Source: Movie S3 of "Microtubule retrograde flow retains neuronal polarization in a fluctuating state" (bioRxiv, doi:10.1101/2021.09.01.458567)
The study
The authors culture hippocampal neurons from embryonic mice (E16.5 to E17.5), mark small patches of the microtubule array in their neurites with light, and follow the patches before and after the neuron has formed an axon.

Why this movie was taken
It is part of the experiments on neurons that already have an axon, imaged after one day in culture without drug treatment. The neuron expresses the tubulin TUBB2a fused to mEos3.2, which changes from green to red fluorescence when hit by 405 nm light. Left panel: not photoconverted (green) tubulin; right panel: photoconverted (red) tubulin; both are shown in grey. White arrows mark the two photoconversion sites, in two different neurites. A white circle signals photoconversion at 0:00 min. The paper defines the axon as the longest neurite, at least 50 µm long and 10 µm longer than the next. The clock starts at -02:00 min; images were taken every 30 s for 10 min after photoconversion. The movie may repeat. No scale bar is visible in the frames supplied.

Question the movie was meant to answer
What happens to the position of the marked tubulin patches over time, and how do the axon and the other neurite compare?

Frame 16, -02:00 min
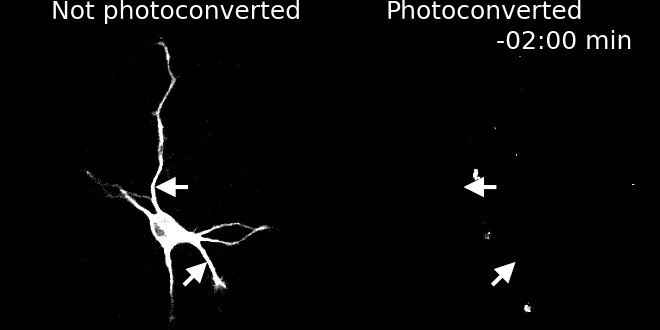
This young hippocampal neuron is sorting its neurites into one axon and several shorter processes that can later become dendrites. Each is held open by overlapping microtubules, polymers of α/β-tubulin that bear load and serve as tracks for kinesin and dynein. From other work, axonal microtubules point mostly plus-end outward, while those in minor neurites are more mixed (PMC12718633). Microtubules can change by adding or losing tubulin at their ends, or whole polymers can be moved by motors or carried along with the array.

Unconverted TUBB2a-mEos3.2 fills the soma and all neurites, reporting polymer plus free dimers. The longest process, presumably the axon, runs from the soma with a few bends to a thin tip; a much shorter neurite on the opposite side ends in a small, spread growth cone. One site lies near the base of the axon, the other between the base and the middle of the shorter neurite.

Marking tubulin in place should separate these possibilities: free dimers should diffuse away quickly, whereas a patch held in polymer would shift only if the microtubules themselves move. No converted tubulin is visible at either site yet. The few bright specks in that channel precede conversion, so they are probably autofluorescent material or debris and must not be read as marked microtubules.

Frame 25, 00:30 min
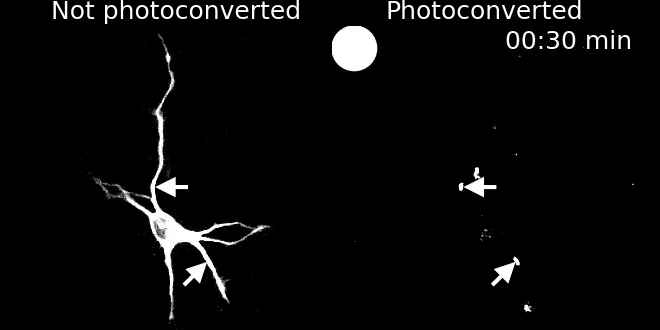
The neuron now carries a local mark on its microtubule array in both neurites: photoconverted TUBB2a appears as one compact patch across the axon shaft and another across the shorter neurite, where there was no signal before. Both patches are still tight 30 s after conversion. Free dimers diffuse in cytoplasm at several square micrometres per second, enough to spread over many micrometres in that time, so most of those converted have probably already dispersed below detection, leaving tubulin built into polymer. The high display contrast could also hide a faint spread. These patches set the starting positions from which any transport can be judged.

The neurite tips are already remodelling. The marked short neurite has pushed its spread growth cone forward into a narrower, tubulin-containing tip, and the thin axon tip reaches slightly farther. Microtubule polymerisation or sliding into the tip could each supply this extension; whether the patch follows will help separate them.

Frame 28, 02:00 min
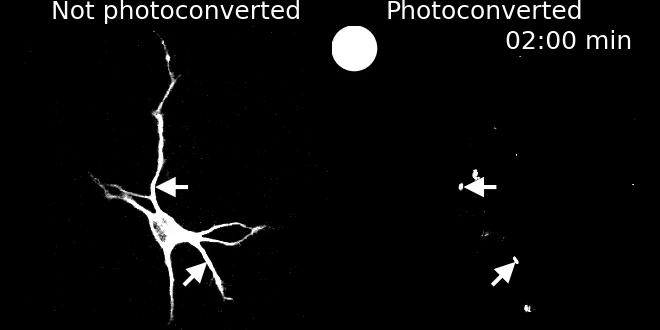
The marked microtubules stay close to their starting positions in both neurites while the tip of the shorter one keeps changing shape. The axon patch remains compact at its site, and the other mark shifts too little to count as transport yet, though slow drift remains possible. Persistence two minutes after conversion supports labelled tubulin being held in polymer. Both marks look slightly smaller, which could reflect subunit loss from dynamic microtubules, but also bleaching or the high display contrast.

The shorter neurite sends small lateral protrusions from its distal shaft and draws them back, while its tip extends a little, then shortens and bends sharply sideways. Actin-driven protrusion and retraction, with microtubule ends bending or depolymerising, probably produce this. The tip has kept most of the ground gained before 00:30 but has not advanced further, so that push was a brief burst rather than steady growth. The axon tip shows no clear net advance.

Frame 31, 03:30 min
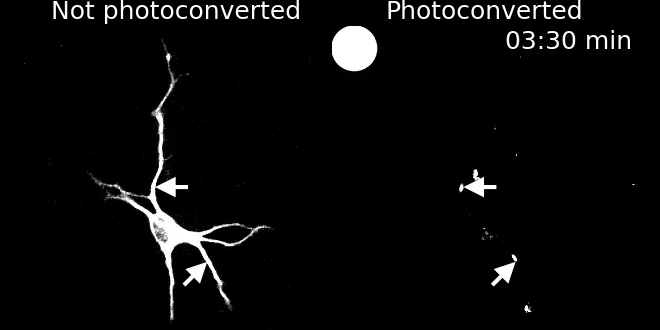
The shorter neurite has begun to carry its marked microtubules toward the soma, while those in the axon stay nearly in place. The short neurite's patch lies closer to the cell body than at 02:00, having moved in the same direction at 02:30 and again at 03:30, by more than twice the amount seen in the axon, whose patch shifts by little more than its usual scatter. The stationary specks hardly move, so the whole field is not drifting. Both patches remain compact, arguing against rapid turnover of the labelled polymer.

Meanwhile the short neurite's hooked tip straightens, swells into a small spread growth cone by 03:00, then narrows and pushes farther out, leaving a bulge behind it. Its patch moves the opposite way, so this extension is not driven by the marked shaft array advancing; actin protrusion and microtubule polymerisation near the tip are likelier. The axon's faint tip draws back slightly, or thins below detection, and fine side protrusions emerge from its shaft and from its distal bend, without visibly displacing its marked microtubules.

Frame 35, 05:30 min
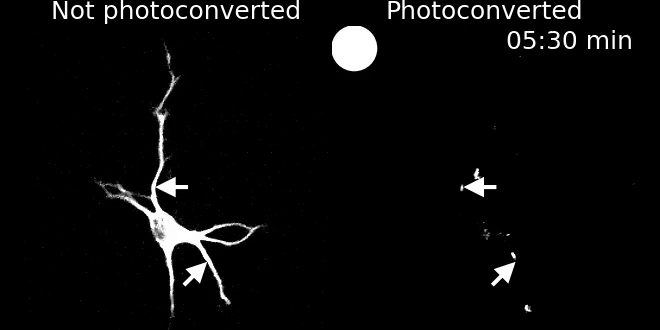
The shorter neurite is carrying its marked microtubules slowly toward the soma, while those in the axon make no net move. Its patch continues closer to the cell body through this interval, with visible gains at 04:30 and 05:30. The fixed specks and the axon patch do not follow, so stage drift is unlikely. The patch's leading and trailing edges advance together, favouring transport of a linked array over subunit loss from one side. In other work, the microtubule network in such neurites also moves toward the soma as a whole, and coupling to actin retrograde flow together with cortically anchored motors has been proposed as the drive (PMC9635826); the movie does not identify the force here. The axon patch dims to about half its 03:30 signal, from bleaching or some polymer turnover.

The short neurite's tip hooks and straightens with no sustained extension, ending slightly shorter with a small bulb. Meanwhile, the axon's mid-length bulge spreads from about 04:30 into a small growth-cone-like fan, probably local actin protrusion, and its fine side branches come and go without moving the marked shaft array.

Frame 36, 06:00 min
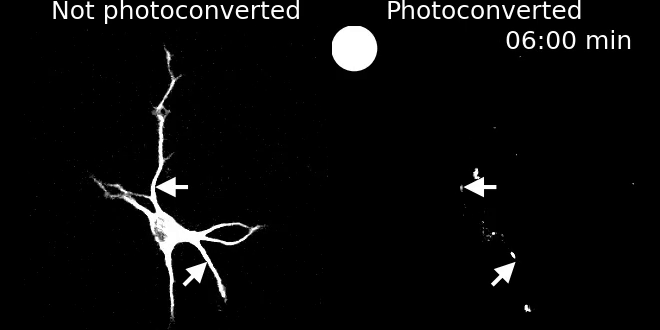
The shorter neurite's marked microtubules make no further clear move in this half-minute. The patch stays compact at about its 05:30 position, so the earlier shift toward the soma is kept rather than reversed. That fits slow transport of the array, although one interval cannot tell a pause from movement too small to resolve. The axon's patch also stays put but is now very faint, so bleaching or tubulin turnover will make later shifts there harder to judge.

The axon's mid-length fan spreads to its widest so far and opens around a small gap, with tubulin-containing strands on either side, and the fine branch nearer the soma lengthens. Actin protrusion at these spots, with microtubules splaying or bending into it, could produce both; neither shifts the marked array at the axon's base.

The short neurite's small terminal bulb narrows and draws back slightly, probably through local loss of protrusion rather than withdrawal of the whole shaft. An unmarked neurite beside the axon extends a fine distal process, and its thin side process toward the axon base becomes more distinct, perhaps as more tubulin enters it.

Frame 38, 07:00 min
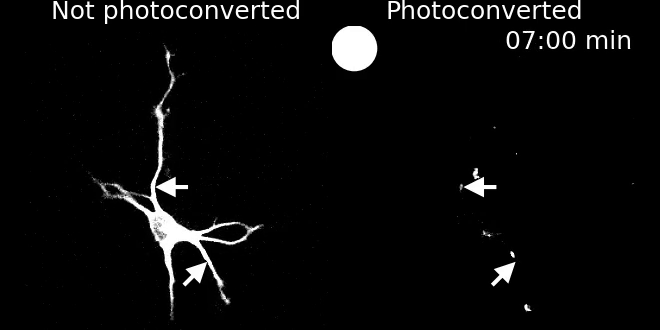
The shorter neurite is extending its tip while its marked microtubules stay behind, so tip growth and shaft-array movement are again uncoupled. The tip narrows by 06:30, then reaches slightly farther out by 07:00 as a thin process with a small swelling behind it. Its patch does not follow: it keeps its shift toward the soma and perhaps gains a little more, though this step is within jitter. Forward sliding of the marked array therefore cannot explain the extension; actin protrusion, with microtubules polymerising or moving locally near the tip, is likelier.

The axon's marked microtubules remain faint but detectable at their starting site, with no matching retrograde shift. The fine side branch farther along its shaft withdraws by 06:30 and is gone by 07:00. The mid-length fan begins to close: its gap fills, one side lobe persists at 06:30, and by 07:00 it is narrower with a bright spot at its edge. A new spike emerges from one of the paired neurites on the opposite side. These brief protrusions probably reflect local actin dynamics.

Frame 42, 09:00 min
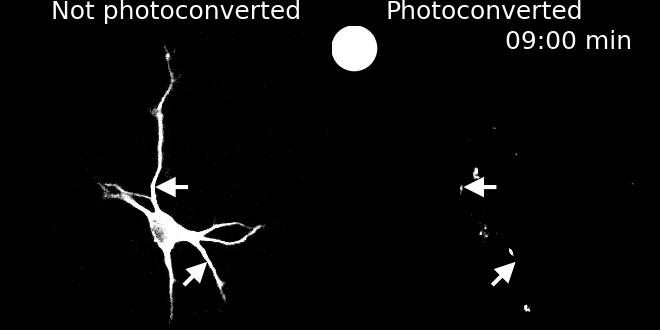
The shorter neurite is still moving its marked microtubules slowly toward the soma. Its patch edges closer to the cell body between 07:00 and 08:30 and more visibly at 09:00, while the nearby fixed speck does not move that way. Each half-minute step is too small to read alone, but together they continue the earlier movement at a similar average rate, so slow continuous transport explains them as well as stops and starts would. The patch stays compact, as expected if linked microtubules move together.

Tip withdrawal does not explain this movement: the tip sprouts brief side spikes at 07:30 and shortens to a blunt end by 08:00, then extends a thin process by 09:00 while the patch moves the opposite way. Local actin and microtubule-end dynamics probably drive these tip changes.

The axon's faint patch remains near its starting site; any soma-ward shift at 09:00 is within jitter. Its mid-length swelling briefly spreads and shrinks, and a side branch reappears at 08:00 but is gone by 08:30.

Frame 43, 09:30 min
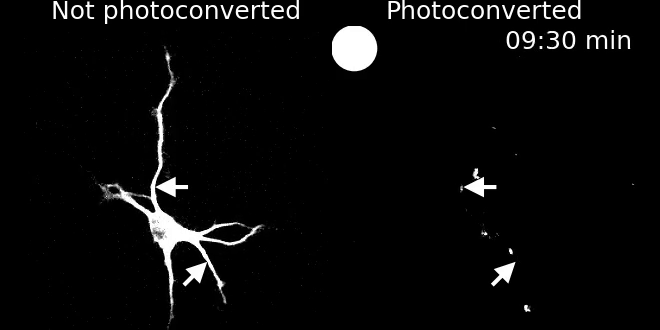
The shorter neurite keeps the soma-ward displacement of its marked microtubules and may add slightly to it, though a half-minute step is hard to separate from jitter. Its patch is still compact, well to the cell-body side of the arrow that marks the conversion site, and has not slipped back after the 09:00 shift. That fits slow retrograde transport of a linked array better than random back-and-forth jitter. The patch looks slightly dimmer, which could reflect bleaching or some subunit loss.

The axon's patch, now only a faint remnant, still lies beside its arrow, so the two neurites continue to differ, although its dimness could conceal a small shift.

The short neurite's thin tip lengthens a little as its patch holds or moves back, so the two remain uncoupled. The unmarked neurite beside the axon remodels more: the two tubulin-containing prongs of its growth cone draw together around a small gap and its end spreads. Actin flow bending or gathering microtubules probably drives this. The axon's mid-length swelling shrinks slightly, without visible movement of the marked array.

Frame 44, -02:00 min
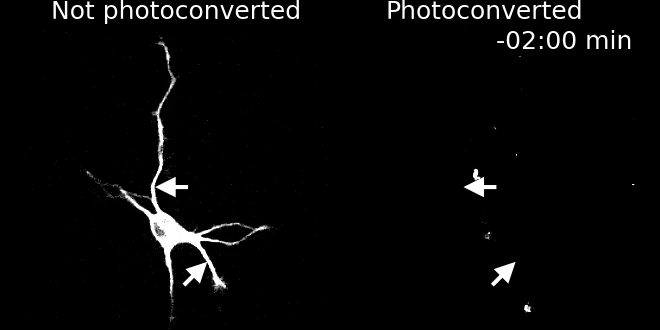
The movie has looped back to its start, so the neuron did not lose its marks or rebuild its growth cone in this step. The replay does allow a before-and-after comparison. Before conversion neither site carries signal, so both patches were genuine photoconverted tubulin, while the large specks already present stay nearly fixed.

By 09:30 the shorter neurite had carried its compact patch clearly toward the soma. If the axon is at least 50 µm long, as defined, the shift since 00:30 was at least about 3 µm, roughly 0.35 µm/min, at or a little above the retrograde flow reported for microtubules in other young hippocampal neurons (median 0.15 µm/min, PMC12718633). The axon's patch moved several times less and stayed beside its arrow as it faded. This fits slow retrograde movement of a linked array in the minor neurite and a nearly stationary one in the axon, though this single cell does not reveal the motor or an anchor.

Tip change does not predict this: the shorter neurite replaced its spread growth cone with a longer, thinner tip mostly before 00:30, and while its array moved back the tip advanced and withdrew about the same length. The axon's visible tip ended shorter although its array hardly moved.

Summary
This neuron holds its neurites open with arrays of microtubules, and marking tubulin in place shows whether an array stays put or travels. TUBB2a-mEos3.2 filled the cell at -02:00, with no converted signal at either site. By 00:30 compact patches crossed the shaft of the presumed axon and that of a shorter neurite. Free dimers should disperse quickly, so the lasting signal is probably tubulin held in polymer.

Both patches were near their starting sites at 02:00. The shorter neurite's patch was moving toward the soma by 03:30 and kept moving at a nearly steady average rate to 09:30, staying compact throughout. The axon's patch dimmed strongly by 06:00 and remained beside its arrow. Meanwhile, the shorter neurite replaced its spread growth cone with a thinner, longer tip before 00:30 and then extended and withdrew it without net gain. The axon's mid-length swelling spread from about 04:30, was widest near 06:00 and had shrunk again by 09:30. Slow transport of a linked array probably explains the moving patch; in other work, actin retrograde flow and cortically anchored motors have been proposed as its drive (PMC9635826), but neither is visible here.

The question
The marked patch in the shorter neurite moves slowly toward the cell body, while the axon's patch stays nearly in place. The 02:00, 06:00 and 09:00 frames show the first patch progressively farther from its arrow toward the soma, while the fixed specks do not follow. If the axon is at least 50 µm long, this shift is at least about 3 µm, roughly 0.35 µm/min. The axon's patch moves several times less, little more than its scatter. Other work on hippocampal neurons likewise found flow strongly dampened in the axon but retained in dendrites (PMC9635826).

For this cell, the movie answers clearly for the shorter neurite and partly for the axon, because the faded patch could hide slow drift. One neuron with one neurite of each kind cannot establish a general rule.

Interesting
1. The shorter neurite's shaft array moves back at least about 3 µm while its tip ends no shorter (00:30 versus 09:30), so the distance from patch to tip grows. New polymer may fill the distal shaft, or tip microtubules may move independently. The uncoupling is fairly certain; its cause is not. Marking shaft and tip together while tracking EB3 comets would test this.

2. The axon's patch fades more than the shorter neurite's (02:00 to 06:00). Faster tubulin turnover could explain this, but axonal microtubules are usually considered the more stable ones (PMC5575062). A weaker initial mark, focus change or the display threshold could mimic it. Patches in the study's neuron without an axon (Movie S1) also fade strongly while moving, so fading is not peculiar to axons. Confidence is low. Raw intensities, bleaching controls and a low dose of taxol would help.

3. The axon's mid-length swelling spreads into a fan and contracts over several minutes without displacing the marked array nearer the soma. It could be an abortive branch site. A travelling actin wave is less likely, because such waves move along neurites at 2–3 µm/min (PMC4805541) and this fan stays in one place. The flare is clear; its identity is a guess. Imaging LifeAct with tubulin for hours would show whether actin waves arrive there or branches later form.

